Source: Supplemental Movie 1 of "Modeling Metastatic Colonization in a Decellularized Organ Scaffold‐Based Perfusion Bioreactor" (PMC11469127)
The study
The authors strip the cells from a mouse lung or liver lobe, keep the remaining extracellular matrix perfused in a chamber with an optical window, introduce cells, and study how they behave in this native 3D matrix.

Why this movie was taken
It is the first live-imaging test of the lung scaffold. 4T1 mouse triple-negative breast cancer cells carrying histone H2B-GFP (green, nuclei) were perfused in through the trachea. Two-photon imaging recorded GFP together with second harmonic generation, a label-free signal from fibrillar collagen; the file's colour for collagen is not stated. Single panel, 10x objective; lung stacks used 25 µm z-steps over 100-130 µm, but how they are displayed is not stated. The printed clock runs from 22:53 h to 51:31 h (its zero is not defined), about 7 min per frame if evenly spaced. Scale bar 100 µm. White ellipses "Inset 1" and "Inset 2" mark regions enlarged in the paper's figure. The last frame is black apart from labels.

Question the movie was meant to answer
What do the cancer cells do over time in the decellularized lung matrix, particularly in the two marked regions?

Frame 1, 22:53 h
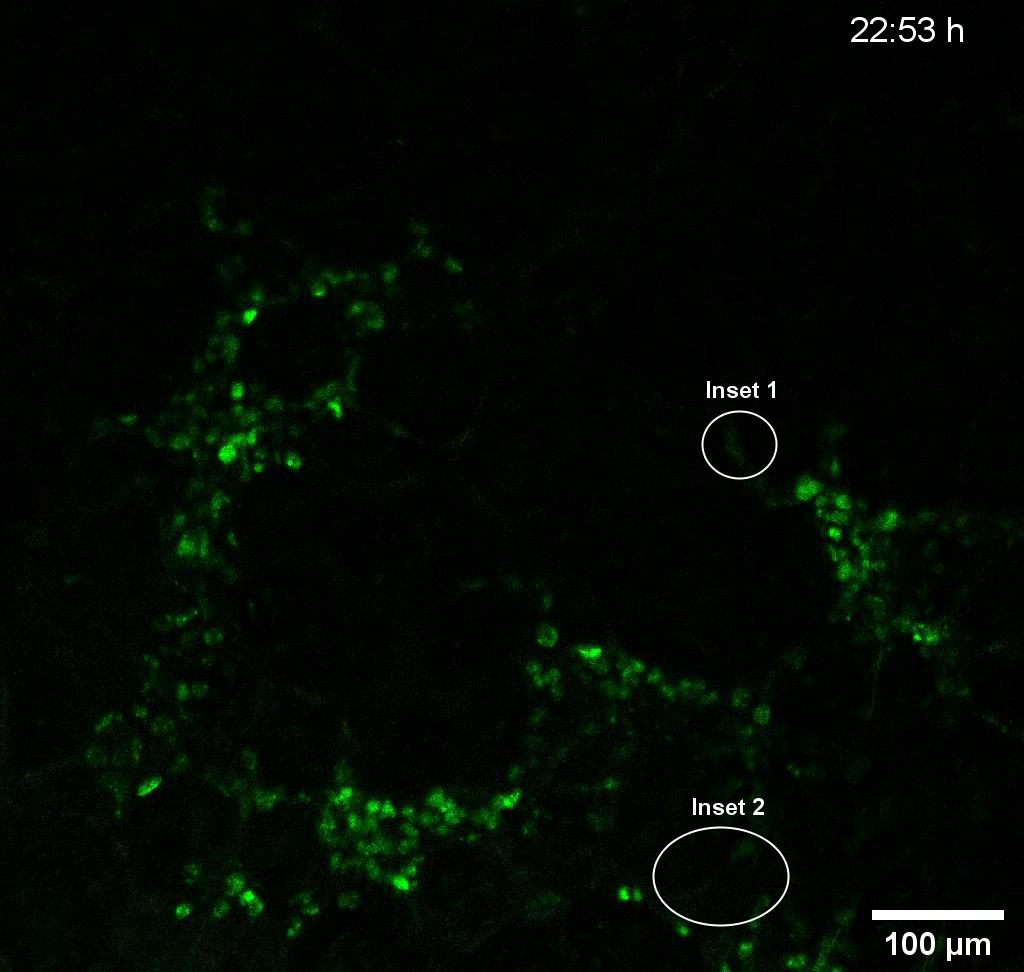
The system is a mouse lung reduced to its extracellular matrix and repopulated with 4T1 breast cancer cells. Decellularization leaves the collagen, elastin and basement membrane that shaped airways, alveoli and vessels, but removes the epithelium, endothelium and immune cells. Perfusion supplies medium, so cell behaviour should reflect the tumour cells, this matrix and flow. H2B-GFP binds chromatin, so each spot is a nucleus; cell bodies and protrusions go unseen. The experiment asks whether cells delivered through the trachea stay put, migrate, divide or die.

At 22:53 h the cells have already settled unevenly. Nuclei form single-file chains and multicellular clusters bordering dark spaces, from about 75 µm, near alveolar size, to over 200 µm, probably larger airspaces or vessel lumens. This suggests that the cells are attached along the walls, although entry by the airway also determines where they could lodge. Most nuclei are round or oval; the brightest, most compact ones could be mitotic or dying, which one frame cannot decide. Collagen is hard to make out; only faint strands hint at fibres. Neither inset is clearly empty: Inset 1 holds a dim, curved rod about as long as a stretched nucleus, and Inset 2 a dim body at its cluster-side edge with a faint line running from it. Both are probably cells lying mostly outside the imaged depth.

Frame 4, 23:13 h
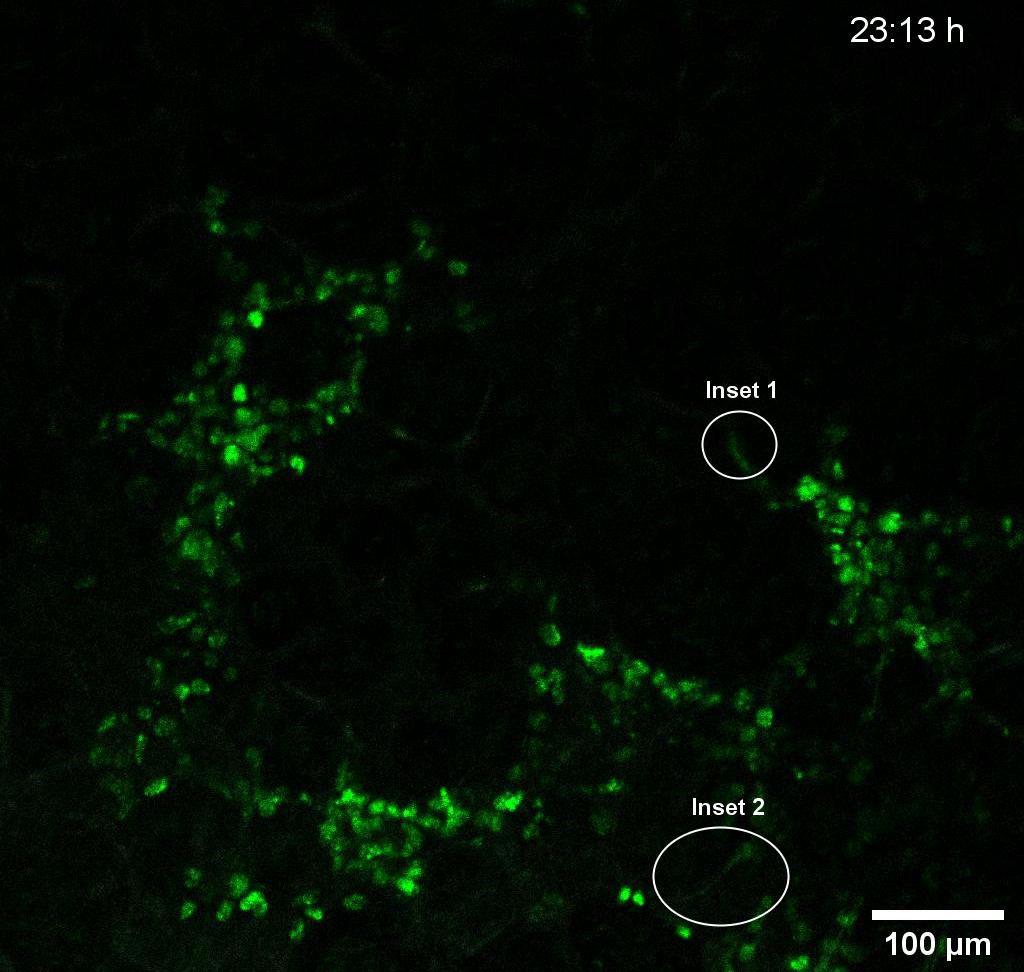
At least one 4T1 cell in the crowded cluster beyond Inset 1 is probably dividing, so the matrix seems able to support proliferation. Its compact, bright chromatin at 22:53 h narrowed into a dense bar by 23:00 h, was sharpest at 23:06 h, and by 23:13 h had given way to two smaller, parallel bars roughly 13 µm apart. That order and pace fit chromosomes aligning on a metaphase plate and then separating in anaphase; nuclear fragmentation in a dying cell is less likely, given the ordered bars. The imaged depth also shifted a little, so a second cell at another level is not excluded. The twin compact nuclei beside Inset 2 could be recent daughters, but they barely change.

Elsewhere, the cells keep their places along the walls, with only small shifts shared by neighbours, as expected of attached cells on a slightly moving scaffold. Nuclei and fibre-like strands brighten together after a dip, so this is not increased H2B-GFP expression or collagen deposition. The strands in both insets become clearer in the GFP signal and keep their positions; they are more likely elongated nuclei than matrix, and no new cell has arrived.

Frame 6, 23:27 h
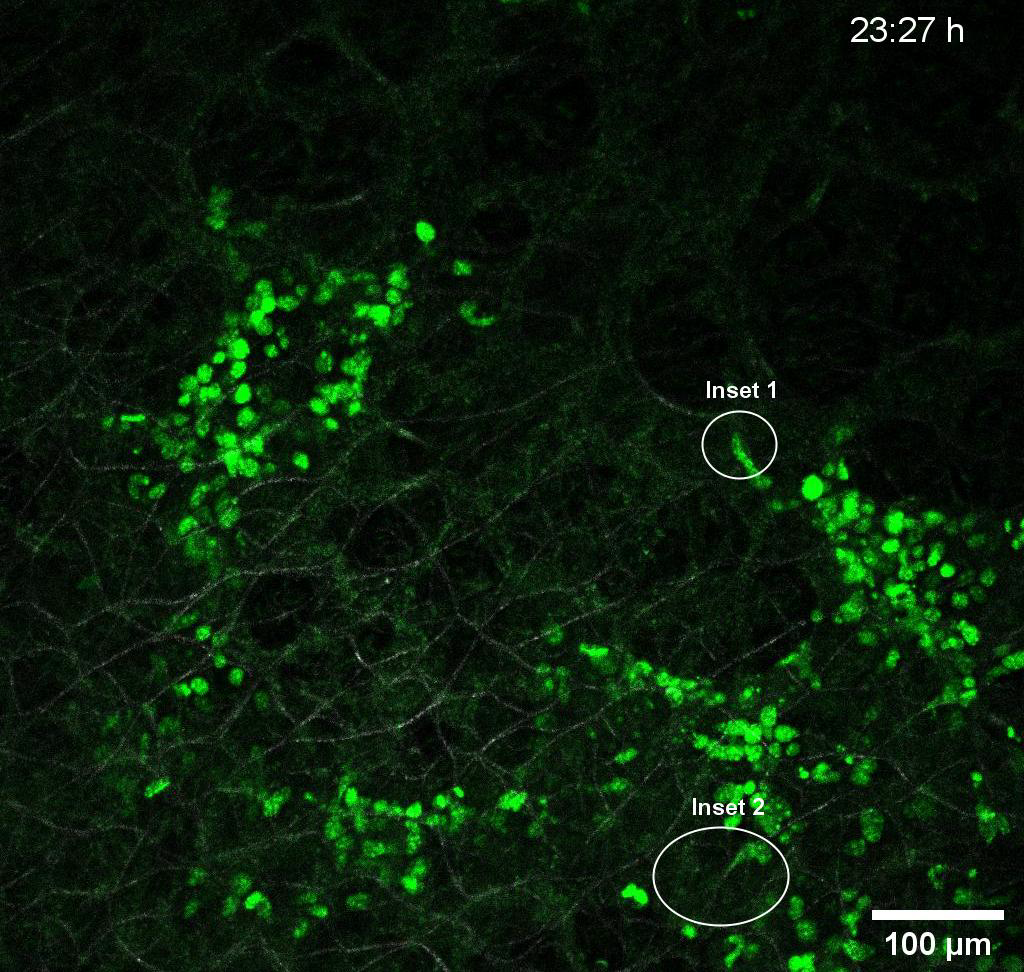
The tumour cells are now seen against the scaffold's own collagen: a mesh of fine, crossing fibres shows by second harmonic generation around and between the 4T1 clusters. Cells could not lay down fibres hundreds of micrometres long in 14 minutes, so this is native matrix, possibly beneath the pleura, brought into view as imaging depth or signal changed. The same shift would explain why nuclei emerge above Inset 2 while part of the far chain fades; neither shows migration or death.

Both inset strands brighten in the GFP channel, unlike the collagen fibres, which strengthens the reading of them as cells. Inset 1 probably holds an elongated nucleus along an airspace wall, in line with smaller bodies leading to the nearby cluster, and Inset 2 a tapered cell with a thin tail, although autofluorescent elastin remains possible. Neither moves appreciably.

A compact chromatin bar at the edge of the far cluster is sharp since 23:20 h. It is straight but about 18 µm long and shows no separation, so a flattened nucleus seen edge-on fits at least as well as a metaphase plate.

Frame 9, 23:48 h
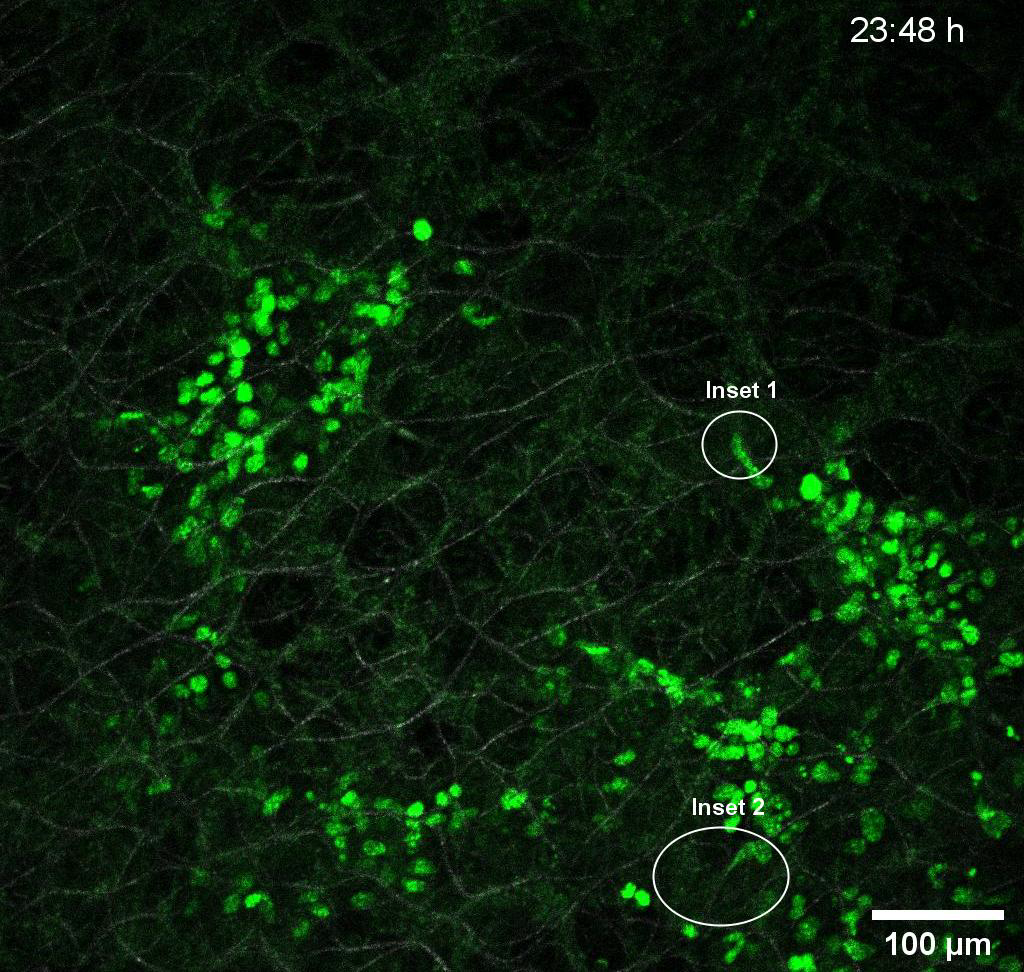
The 4T1 cells remain largely anchored over these 21 minutes. The collagen mesh now runs across most of the imaged lung, including the previously dark region above Inset 1. It was fully in view by 23:34 h, kept the same fibre pattern, and is already slightly weaker at 23:48 h. This is best explained by the imaged depth reaching a level of native matrix and pausing there, with no visible sign that the cells pull or degrade the fibres. Several nuclei in the lower cluster dim while others sharpen, probably for the same reason.

Against this fixed mesh, one or two nuclei in the small group below the far cluster shift about 5 µm while an immediate neighbour stays put. This may be slow crawling or jostling, but one interval cannot establish migration. The twin nuclei beside Inset 2 now separate more clearly, compatible with recent daughters, though reorientation could look similar.

The chromatin bar at the far cluster stays single and about as long as before, which makes a flattened nucleus seen edge-on more likely than a metaphase plate. The elongated structures in both insets hold their positions and shapes.

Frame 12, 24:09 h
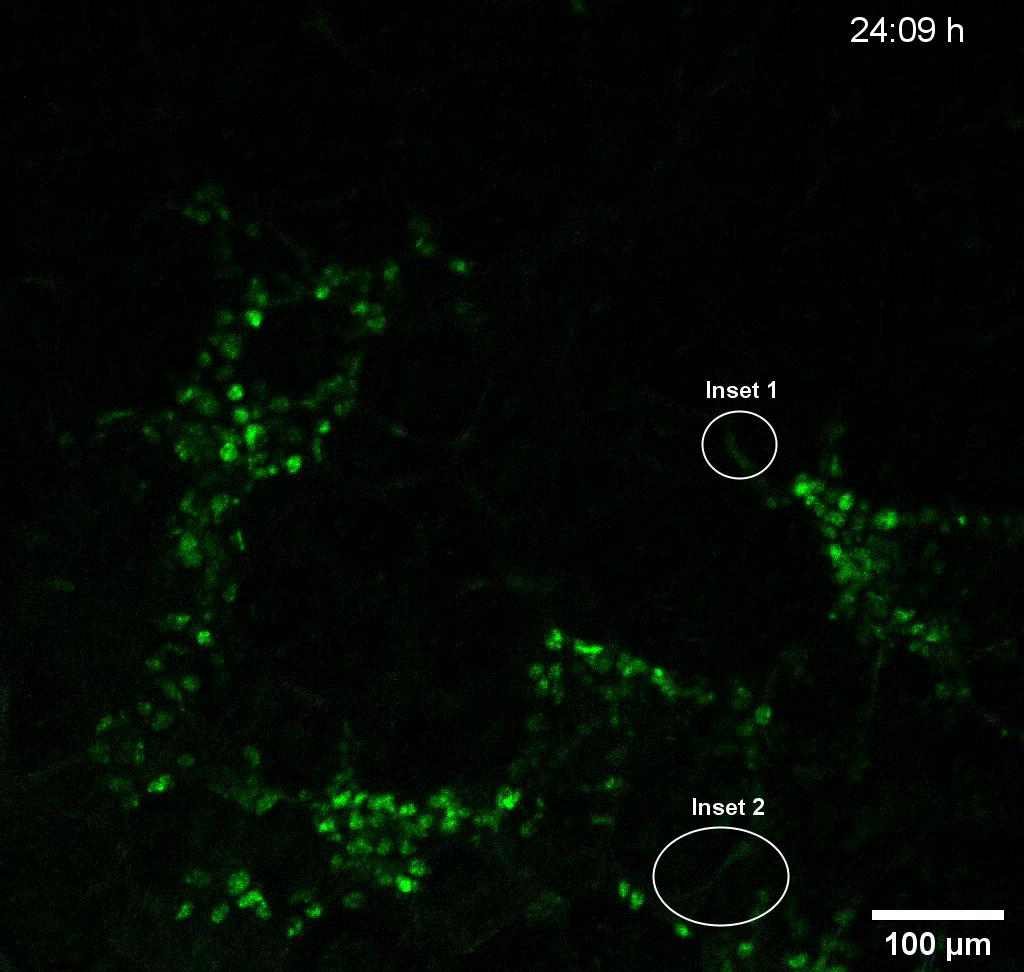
The 4T1 colony has most likely not reorganised; the imaged depth has moved away from the collagen mesh to a level where the cells line airspace walls. Fibres and the compact group above Inset 2 fade step by step together over 21 minutes, while single-file nuclei sharpen around dark spaces, much as at 22:53 h. Matrix degradation or mass cell death would not remove both in this order and also reveal intact nuclei elsewhere.

Together, the two levels suggest a colony that follows the lung's architecture in three dimensions, with cells bordering a large central space, probably an airspace or vessel lumen. At the end of one chain, a nucleus roughly 20 µm long stays stretched along this border, more like a flattened, spread cell than a metaphase plate.

The structures in both insets dim without clear displacement, and the twin nuclei beside Inset 2 remain paired, about 12 µm apart. No new division or migration is evident.

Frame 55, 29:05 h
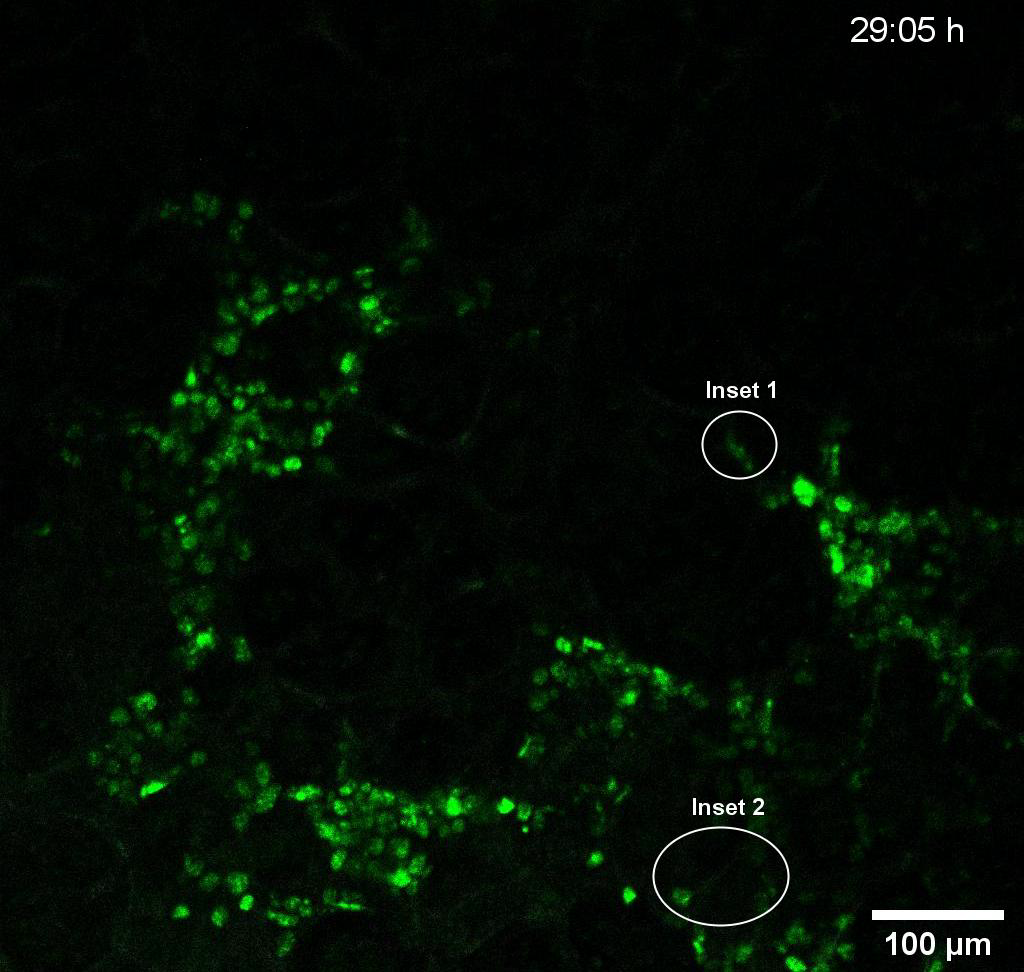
Over nearly five hours the 4T1 cells have begun to travel while the colony kept its form, so this matrix supports migration as well as attachment. In Inset 2 the tapered cell left its cluster-side edge: from about 26:13 h its nucleus stretched into a rod over 30 µm long, slid roughly 50 µm along its own axis, and rounded up at the opposite edge by about 28:17 h. That is some 20 µm/h, well beyond the sway shared by neighbours. A nucleus so narrow suggests crawling in confinement or along a fibre; in collagen gels, fibrosarcoma nuclei likewise deform as cells squeeze through pores (PMC6627020). Another nucleus remained at the starting edge.

The twin nuclei beside Inset 2 also crawled apart, from about 12 to 30 µm by 25:18 h and then more slowly to nearly 40 µm. Both stay in view throughout, so they are the same cells.

Elsewhere, chains and clusters still border the same dark spaces, though many individual nuclei no longer match. The collagen mesh and deeper nuclei come and go about every 76 minutes as the imaged depth shifts, so their fading is not matrix loss or cell death. Stretched nuclei beyond the far cluster follow a thin strand, suggesting that cells use matrix or airspace walls as tracks. The elongated structure in Inset 1 has become more beaded but holds its place. At matched depth the number of nuclei has risen by less than a tenth, too little to show net growth.

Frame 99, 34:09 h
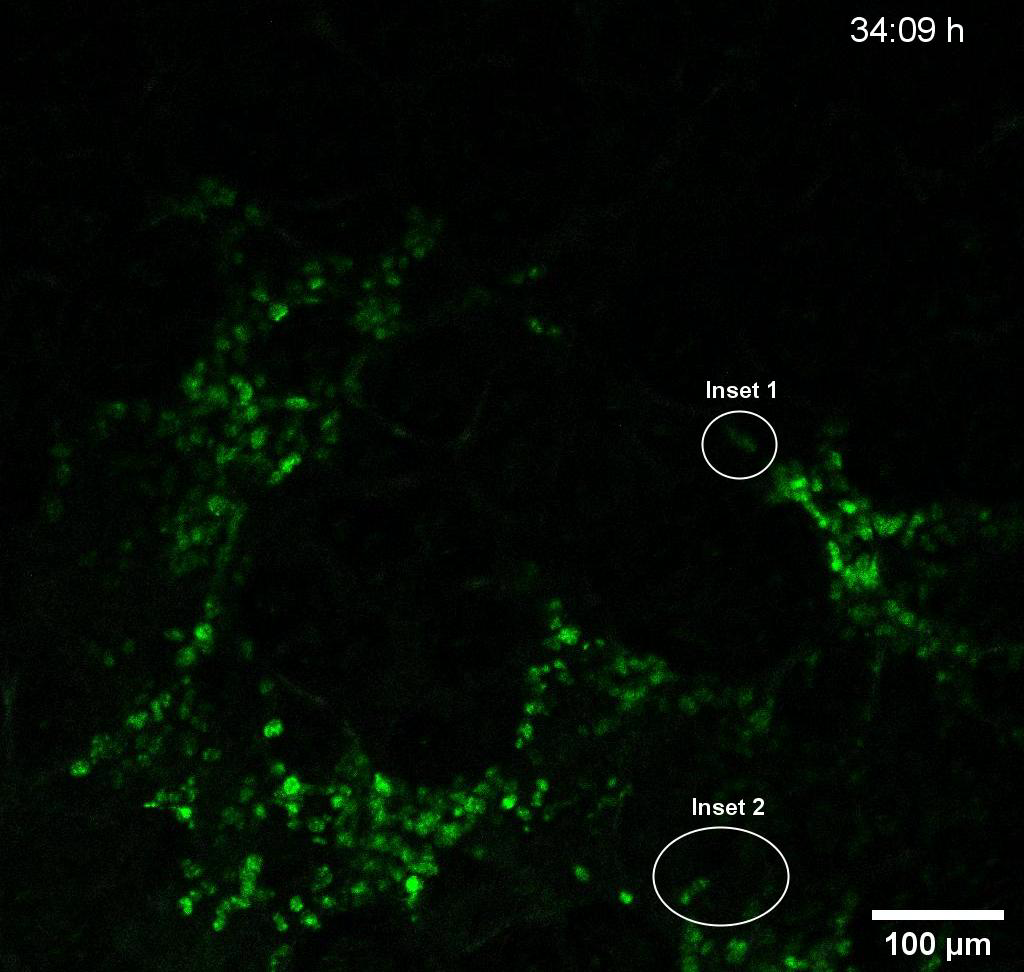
The 4T1 colony keeps turning over locally while still clinging to the lung's architecture. The same large dark space persists, bordered by the lower cluster and the chain beside it, but nuclei along this border have changed places. Around the small, alveolus-sized space in the upper cluster, the single-file ring has lost its regularity, so cells there have probably shifted along or off the wall, though imaging depth also affects this.

In Inset 2, the migrated cell rested at the far edge for about five hours, then from about 33:28 h its nucleus stretched again and moved some 10 µm back toward where it came from. A pause followed by reversal suggests a cell exploring a path rather than following a steady cue.

Inset 1 now looks clearly cellular. The beaded bodies that linked it to the neighbouring cluster drew away by about 32:26 h, leaving one compact nucleus lying at a shallower angle than at 29:05 h, as when a cell reorients.

The two compact nuclei beside Inset 2 remain nearly 40 µm apart after varying between about 30 and 50 µm, so they wander rather than keep separating; one has moved about 15 µm, the other hardly at all. Small nuclear groups now stand out beyond the upper cluster, possibly dispersing cells. At the collagen-mesh level nuclei are roughly a tenth more numerous than around 29 h, hinting at growth without proving it.

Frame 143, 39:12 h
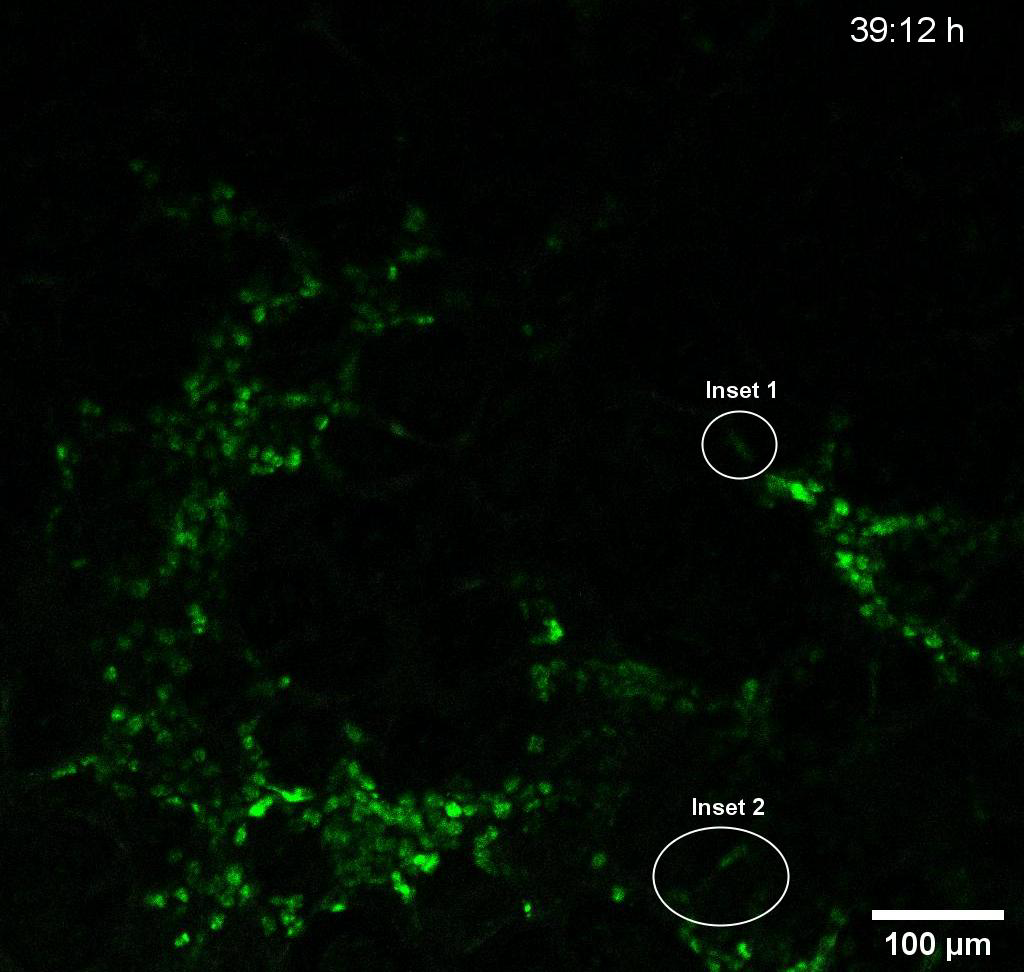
A 4T1 cell reverses along its path and then most likely divides, so one cell here shows both migration and proliferation in the bare matrix. In Inset 2 the stretched nucleus crept back from the far edge toward the cluster side, about 45 µm from 33:28 h to 38:24 h, or roughly 9 µm/h and slower than its outward run. It kept to the same line, as expected of a confined cell or one following a fibre, though no track is resolved. At 38:24 h the rod is replaced by one very bright, dense bar; at 38:31 h two dense bars lie about 18 µm apart on either side of that position, and two nuclei remain near there beside an older neighbour. This fits metaphase, anaphase and daughter formation, and it is seen where a single long nucleus lay at comparable depth minutes earlier. The elongated nucleus at 39:12 h is therefore probably a daughter.

The Inset 1 nucleus steepens with little net travel, while scattered nuclei extend beyond the upper cluster and the first few appear near the previously empty far margin of the field. The chain beside the lower cluster has thinned, probably through cells relocating. The compact pair beside Inset 2 is now about 30 µm apart. At the collagen-mesh level nuclei have increased by about another tenth since 35 h, consistent with slow growth. Collagen fading again reflects depth, not degradation.

